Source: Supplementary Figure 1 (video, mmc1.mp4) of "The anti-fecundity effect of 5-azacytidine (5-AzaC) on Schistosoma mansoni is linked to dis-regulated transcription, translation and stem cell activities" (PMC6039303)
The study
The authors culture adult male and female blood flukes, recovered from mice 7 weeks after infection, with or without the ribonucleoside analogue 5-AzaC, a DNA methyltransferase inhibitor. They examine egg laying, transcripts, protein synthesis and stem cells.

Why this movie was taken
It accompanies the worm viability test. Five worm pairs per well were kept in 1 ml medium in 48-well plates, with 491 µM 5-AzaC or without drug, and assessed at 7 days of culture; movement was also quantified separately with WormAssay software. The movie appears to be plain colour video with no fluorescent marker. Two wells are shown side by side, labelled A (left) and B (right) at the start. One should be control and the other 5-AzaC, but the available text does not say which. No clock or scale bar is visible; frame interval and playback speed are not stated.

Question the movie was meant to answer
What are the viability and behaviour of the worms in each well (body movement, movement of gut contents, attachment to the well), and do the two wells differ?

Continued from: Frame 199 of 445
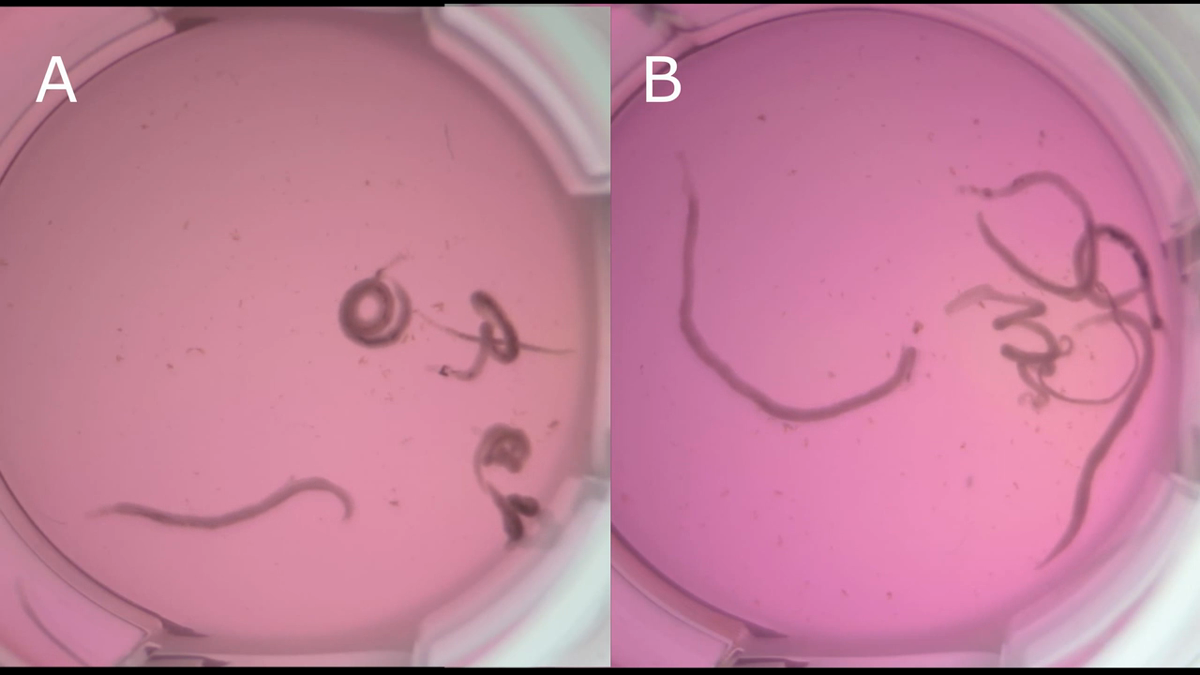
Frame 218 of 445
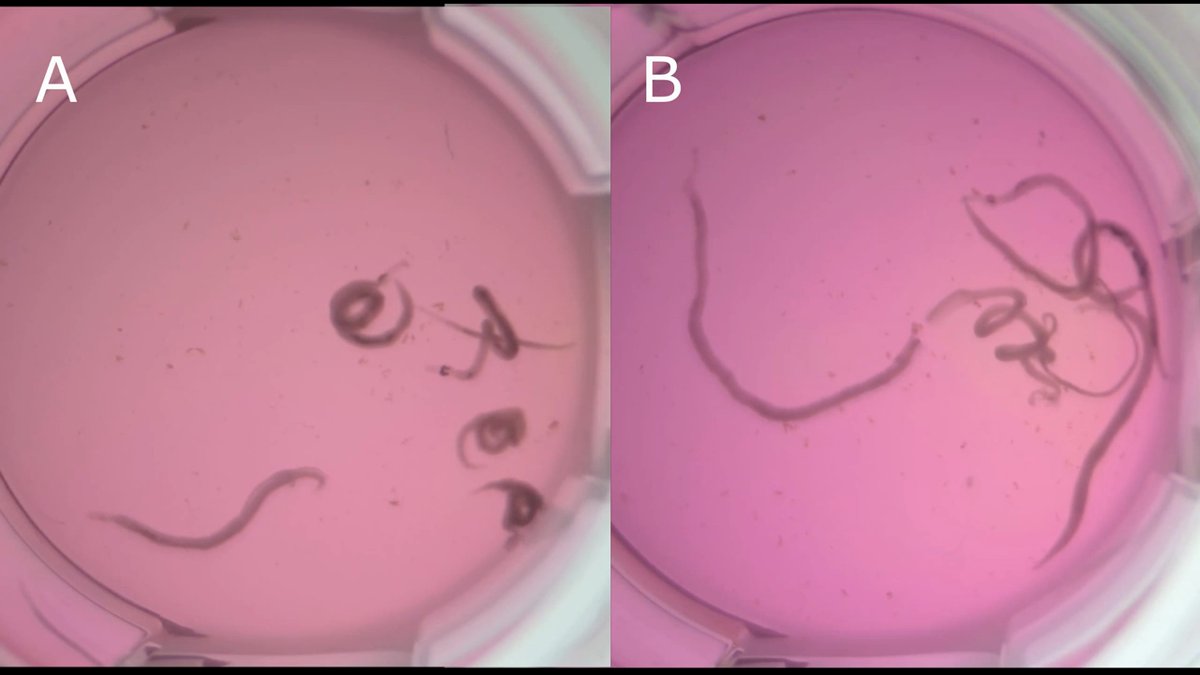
A's two wall knots are separate worms or pairs, each with its own muscle control: the thin limbs that overlapped draw apart early, and each ends in its own free taper. The upper one curls its limb beside its coil, while the lower one bends its tip away. A's extended worm steadily steepens its S and draws its ends closer, as expected if longitudinal muscles shorten on opposite sides of neighbouring segments. The ringed worm changes little until late, when its inner loop tilts and its coils loosen, again arguing against rigid contraction.

In B, the free worm straightens its blunt hind end and advances it back to the debris. The folded worm rounds its zigzag into loops and extends its pale end to the same spot; the two ends nearly meet, but no grip or pairing is evident. The slender end near the wall returns to its neighbour's tip. Both wells remain motile, and no further shift of gut contents is clear.

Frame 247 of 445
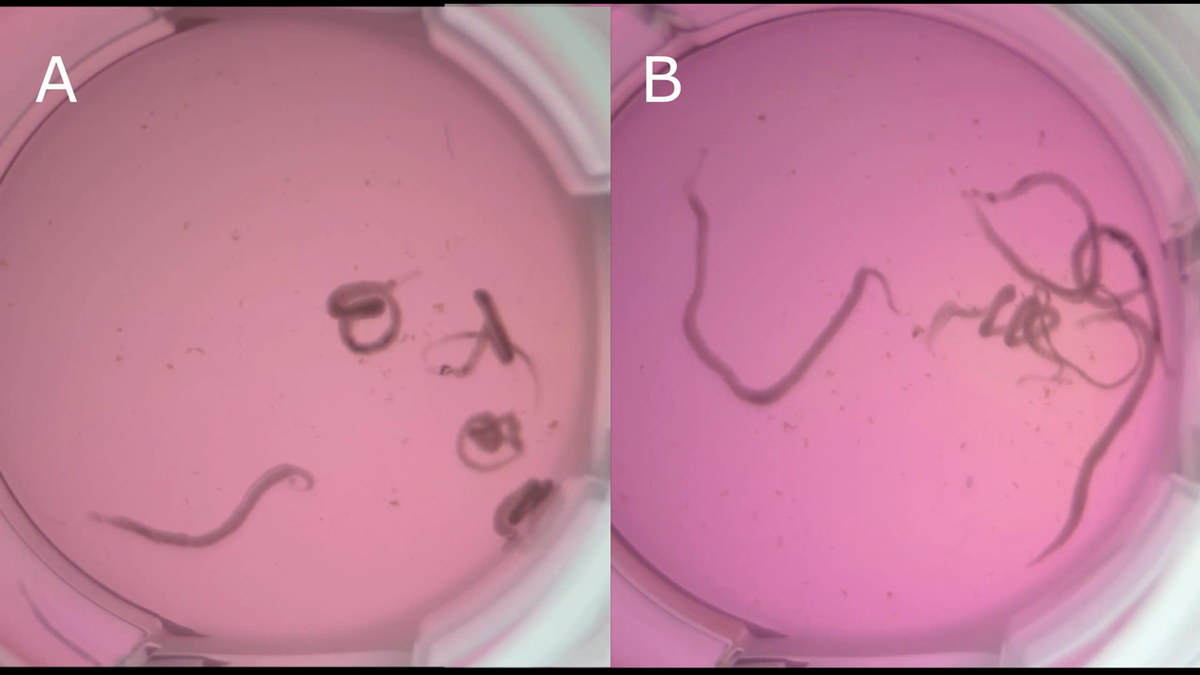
B's free worm changes from retraction to extension, as a slender tip pushes out of its blunt hind end while the trunk in front holds its bend. The tip hooks back on itself, then around mid-interval the whole limb swings quickly upward and the trunk tightens from a broad U toward a V. One-sided longitudinal muscle contraction probably drives the swing, while circular muscle could lengthen the tip. The abrupt step from a thick limb to a thin tip also suits a female's tail emerging from the male's canal. The tip briefly reaches the folded worm's pale end, then pulls clear of both it and the debris, so contact again leads to neither attachment nor pairing.

B's folded worm holds its loops, then late on packs them into a short stack and draws its pale end back.

In A, the ringed worm tips its inner coil edge-on, the extended worm curls its tip into a small loop, and the lower wall worm flattens into stacked coils. Both slender threads of the folded worm swing round late, while its sucker-like ring stays fixed. Those threads are probably the two ends of a female or, for one of them, the male's tail. A remains compact but active.

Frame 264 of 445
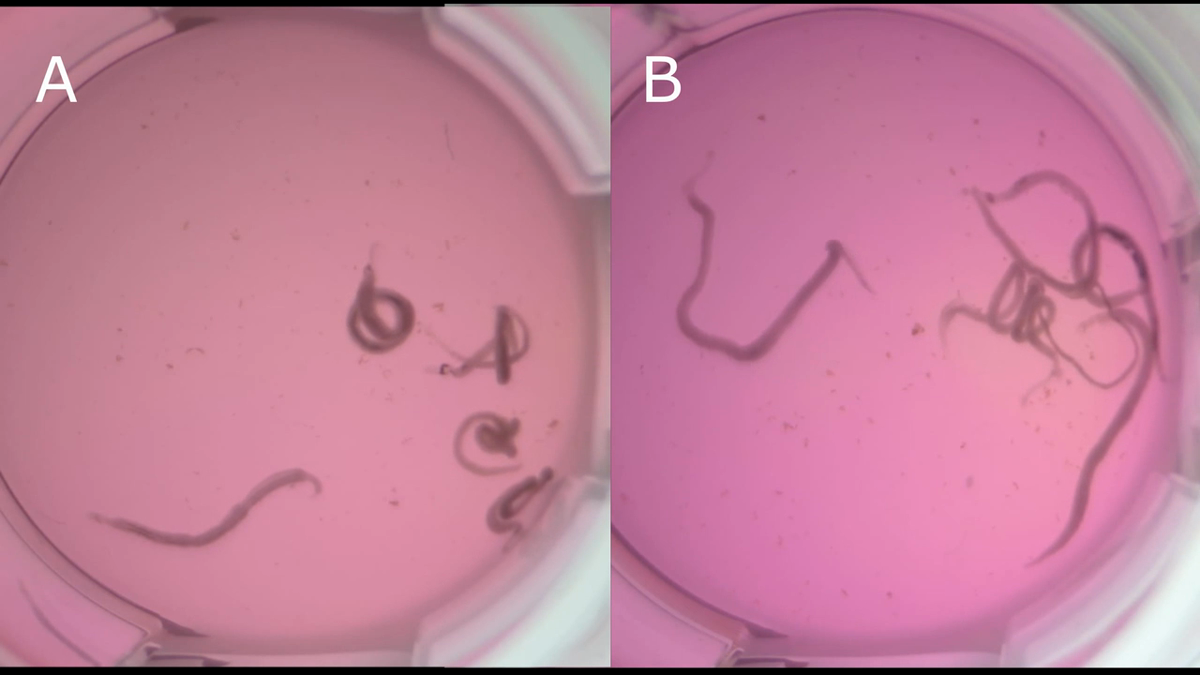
A's folded worm makes the fastest movement here and shows that its slender part is actively driven. The thread first straightens outward from the thick limb over most of the interval, then flicks back and folds against that limb in a loop. Muscle shortening along one side would explain the flick. Because the worm's head end is the still, sucker-bearing one, the thread may be a female's free end or the male's tail. The ringed worm turns its inner coil flat and opens the stack into a plain ring with its head end protruding, the extended worm uncurls its tip into a hook, and the lower wall worm opens its flattened coils late. A's compact posture therefore still relaxes repeatedly.

B's free worm withdraws its hind end further from the debris by gathering its trunk, kinking the U. The pale neck at its other end bends, but the body just behind it barely leaves its spot, which fits a ventral sucker holding the floor better than simple rest. The folded worm re-expands its packed stack into taller loops late.

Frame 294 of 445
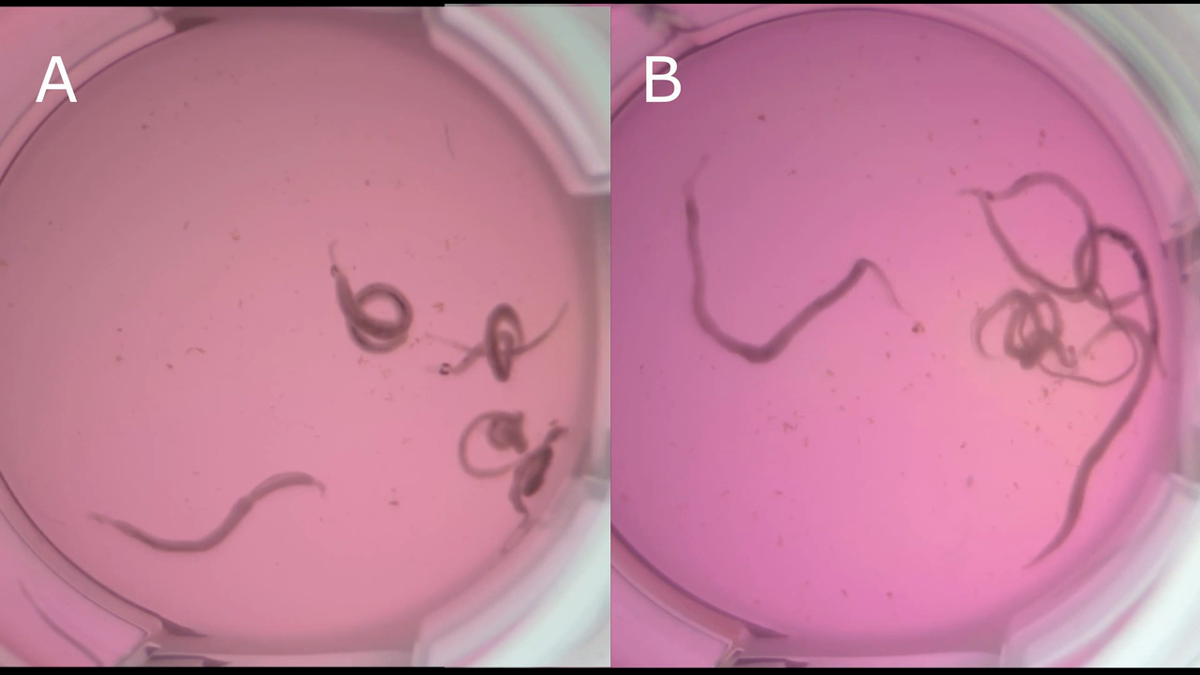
A's folded worm reverses its earlier flick, but more slowly: the slender part opens from its loop and reaches steadily toward the wall until it is nearly straight, while the thick coil remains largely edge-on. Relaxation of the shortened side, perhaps with opposing muscle contraction, would explain this, and it shows that the flick was not a locked spasm. The lower wall worm changes faster and earlier, lifting its coil off the wall side and hooking its tip, then mostly holding that pose. The ringed worm feeds a longer head end out of its ring, so A's worms can extend as well as tighten.

B's free worm straightens its kinked limb and turns its U into an open V. Its blunt hind end unbends late, sending the slender tip back toward the debris without reaching it. The folded worm draws in its pale ends and turns its stack into overlapping rings, mostly late.

Motility thus persists in both wells. The front ends of A's folded and B's free worm keep their places, as expected of sucker hold.

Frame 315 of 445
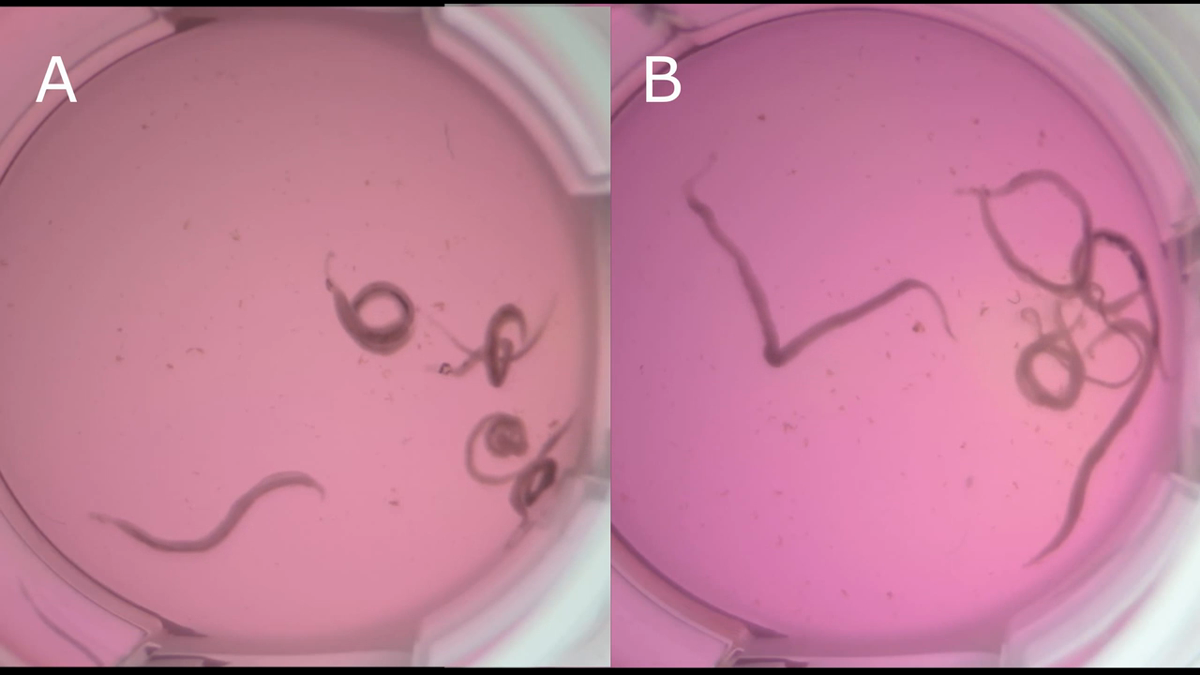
B's free worm reaches out again by lengthening its hind limb while folding sharply at mid-body. Its open V closes into a crisp corner early, then the thin-ended limb slowly elongates and narrows, carrying the tip past the debris without displacing it. Circular muscle squeezing that limb would probably lengthen it, while longitudinal muscle on the inner side holds the corner. The front limb straightens but its base behind the pale neck barely moves, which fits anchorage by the ventral sucker, though drag on the well floor could contribute.

B's folded worm gathers its overlapping rings into one thick ring over the first half, then late and quickly swings its pale ends upward and curls one of them, so ends and trunk again act separately.

In A, the extended worm is nearly still and the ringed worm changes little. The lower wall worm opens its compressed bundle into a small loop mainly at the end, and the folded worm tilts its ring slightly open. A is quieter in this interval, but not paralysed.

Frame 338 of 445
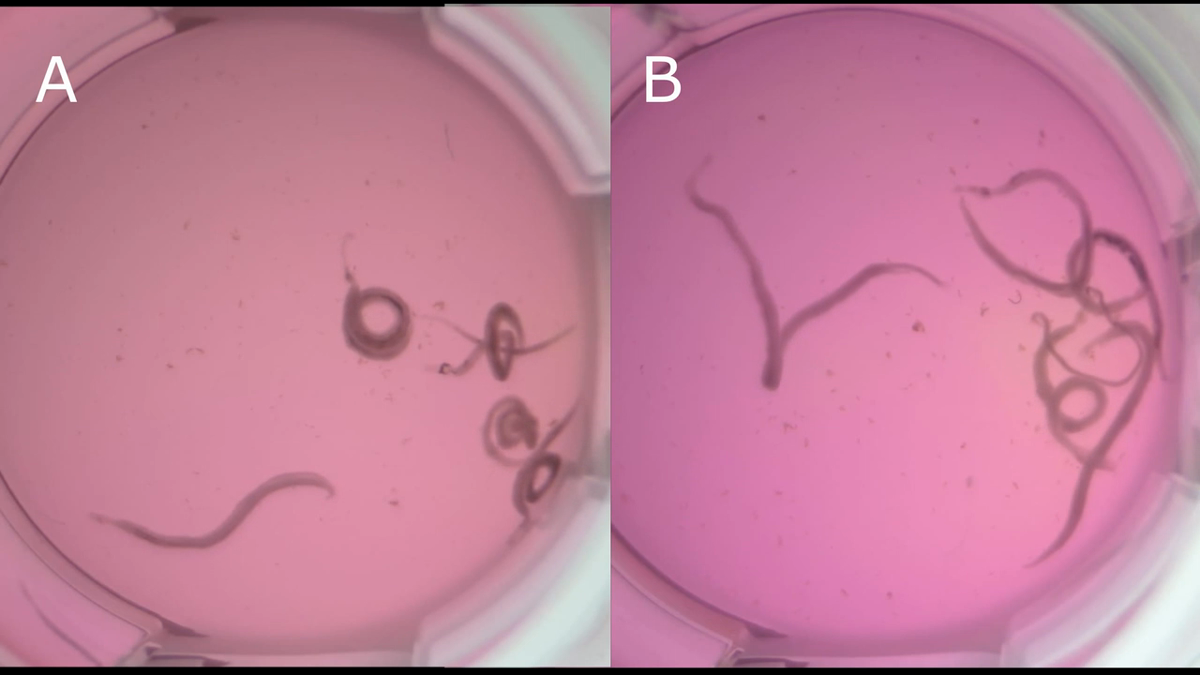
B's free worm tightens its mid-body corner into a hairpin, pressing the bases of its two limbs together as a short stem. The fold advances steadily away from the limb tips while the front end stays almost in place, so the worm is probably feeding length into the fold as longitudinal muscle shortens along its inner side. The fixed front again fits sucker anchorage. Meanwhile, the slender hind tip gradually unhooks and straightens outward, so tip and trunk follow opposite programmes.

B's folded worm makes the larger change: its thick ring tips nearly edge-on early, then unwinds into a smaller ring with a long limb extending toward the wall worm. Relaxation of the inner-side muscle would release the coil this way. Along the wall, one body holds dark, pigmented patches, probably gut contents; late in the interval the densest end of one patch pales slightly. The pigment may be shifting inside, but a small tilt of the body could do the same.

In A, the upper wall worm winds its open loop into a tight spiral, mainly late, and the ringed worm swings its free end upward. The extended worm barely shifts. Both wells remain motile.

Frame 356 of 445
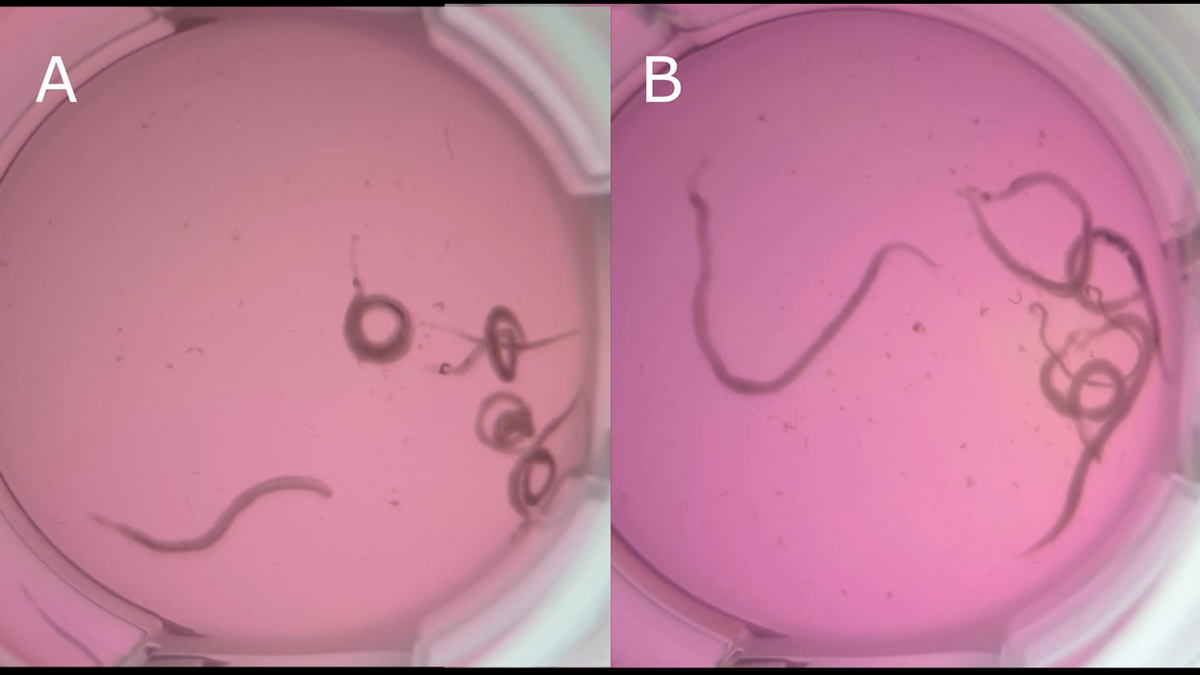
B's free worm releases its hairpin, so that tight fold was a reversible contraction. The paired limbs first part along the stem, confirming that it was one body folded against itself; the remaining corner then rounds steadily into a broad U. Relaxation of the shortened inner-side longitudinal muscle, probably helped by shortening on the outer side, would open the fold this way. Both ends stay nearly in place while the trunk does most of the moving. Only the front end has kept the same place through earlier sweeps, so it is probably anchored, whereas the hind tip is merely resting.

B's folded worm draws its long limb back in and packs its loops beside the wall worm into overlapping rings, mainly in the second half. A slender body with a curled free end crosses this ring, probably a female partly outside the canal.

In A, the upper wall worm loosens its spiral and the extended worm straightens its hooked tip slightly. These smaller movements still show relaxation, while A's compact postures persist.

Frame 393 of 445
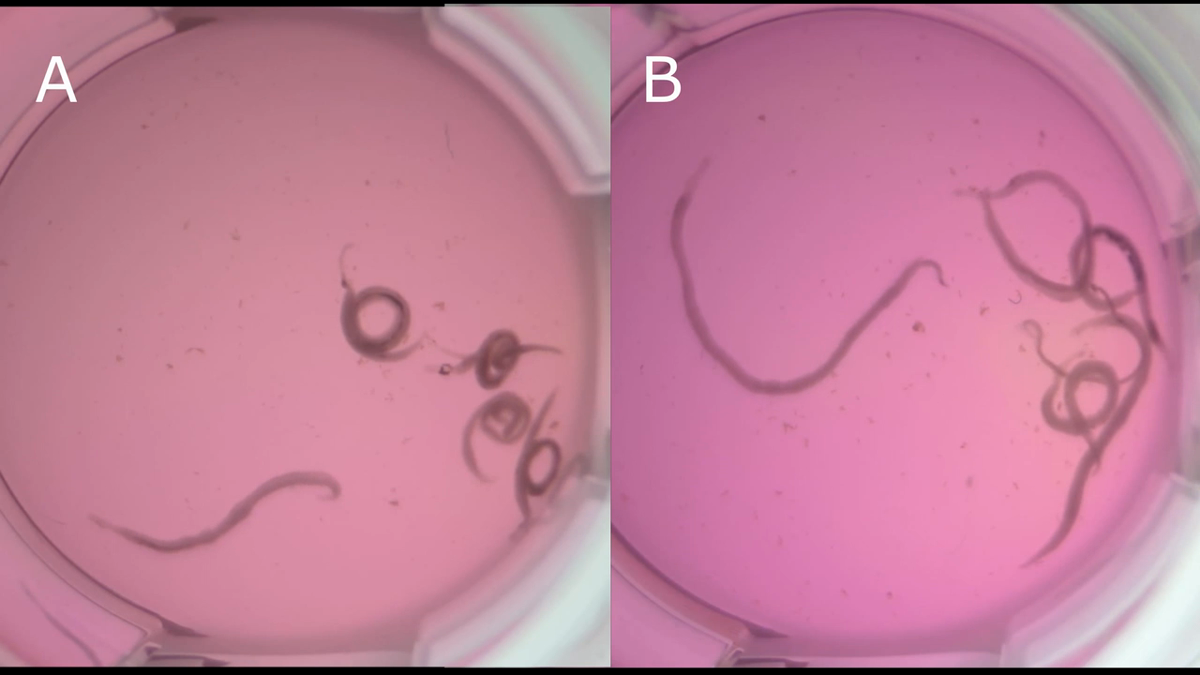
B's free worm sweeps its thin-ended hind limb back and forth. In the first half the limb swings inward and steepens, narrowing the U. It then reverses, reaches outward again and hooks its tip down, leaving a broader curve. Longitudinal muscles on opposite sides of the body probably shorten in turn. The front limb bows outward, and the kinked pale neck smooths into a slender taper, so the head moves freely while the body just behind it hardly leaves its spot. A sucker placed behind the head would allow exactly this. B's folded worm changes less, drawing its overlapping rings together.

In A, the upper wall worm opens its outer loop early and swings it out as a free arc. The folded worm does the opposite, gradually tightening its ring into a knot as its slender part draws in, still without shifting its sucker-like ring. The extended worm hooks its tip and becomes uneven in thickness at mid-body, probably from local contraction.

A's worms are thus still active along their length, though over shorter distances than B's free worm.

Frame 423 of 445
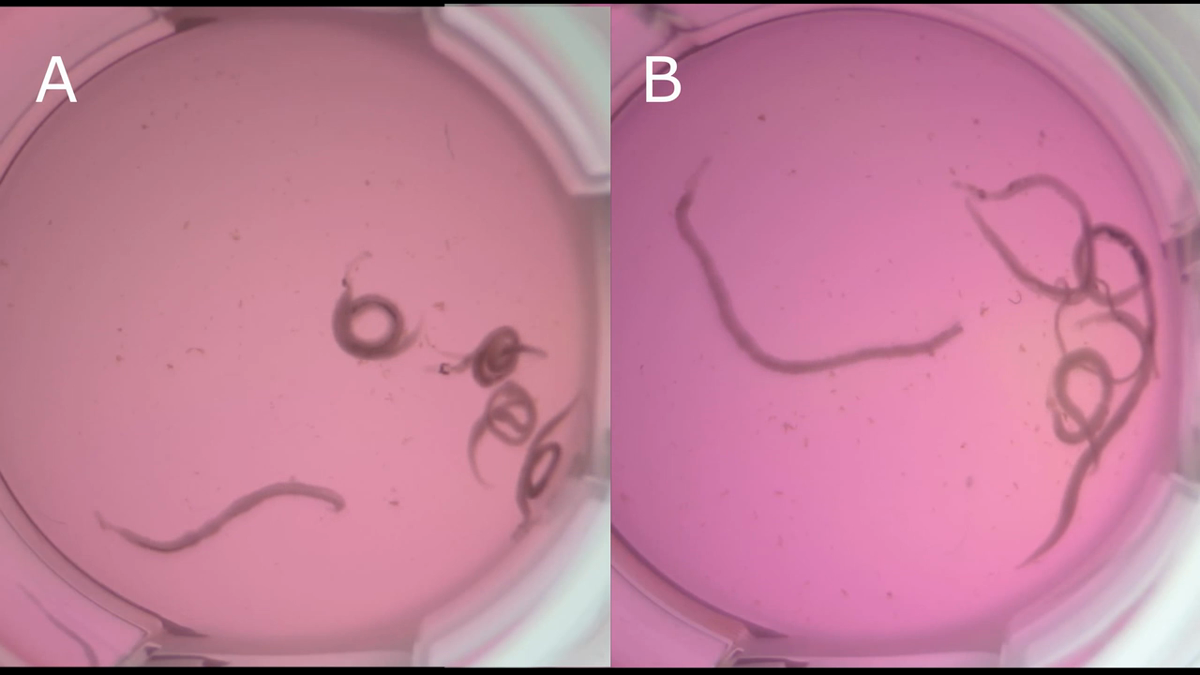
B's free worm swings its whole hind limb down, then suddenly pulls in the tip. The limb sinks steadily through the interval and flattens the U into a broad L, as expected if longitudinal muscle on the limb's lower side shortens while the other side lengthens. The hooked tip persists until the final moments, when it disappears into a straight, blunt end, by rapid longitudinal shortening or by a female's tail withdrawing into the canal. Late in the sweep, the limb meets the debris clump and drags or pushes it slightly, a passive nudge. The neck at the front end kinks and thickens again, so its earlier smoothing was reversible.

The slender body crossing B's folded worm first holds its curled end, then quickly extends it to the wall group as the ring lengthens. Because it crosses the ring as a separate, much thinner body and moves on its own, it is most likely a female partly out of the canal.

In A, the ringed worm tightens slightly, the upper wall worm relaxes its coil and lowers its free arc, and the extended worm unhooks its tip and evens out its mid-body. These local contractions are therefore releasing, though over shorter distances than in B.

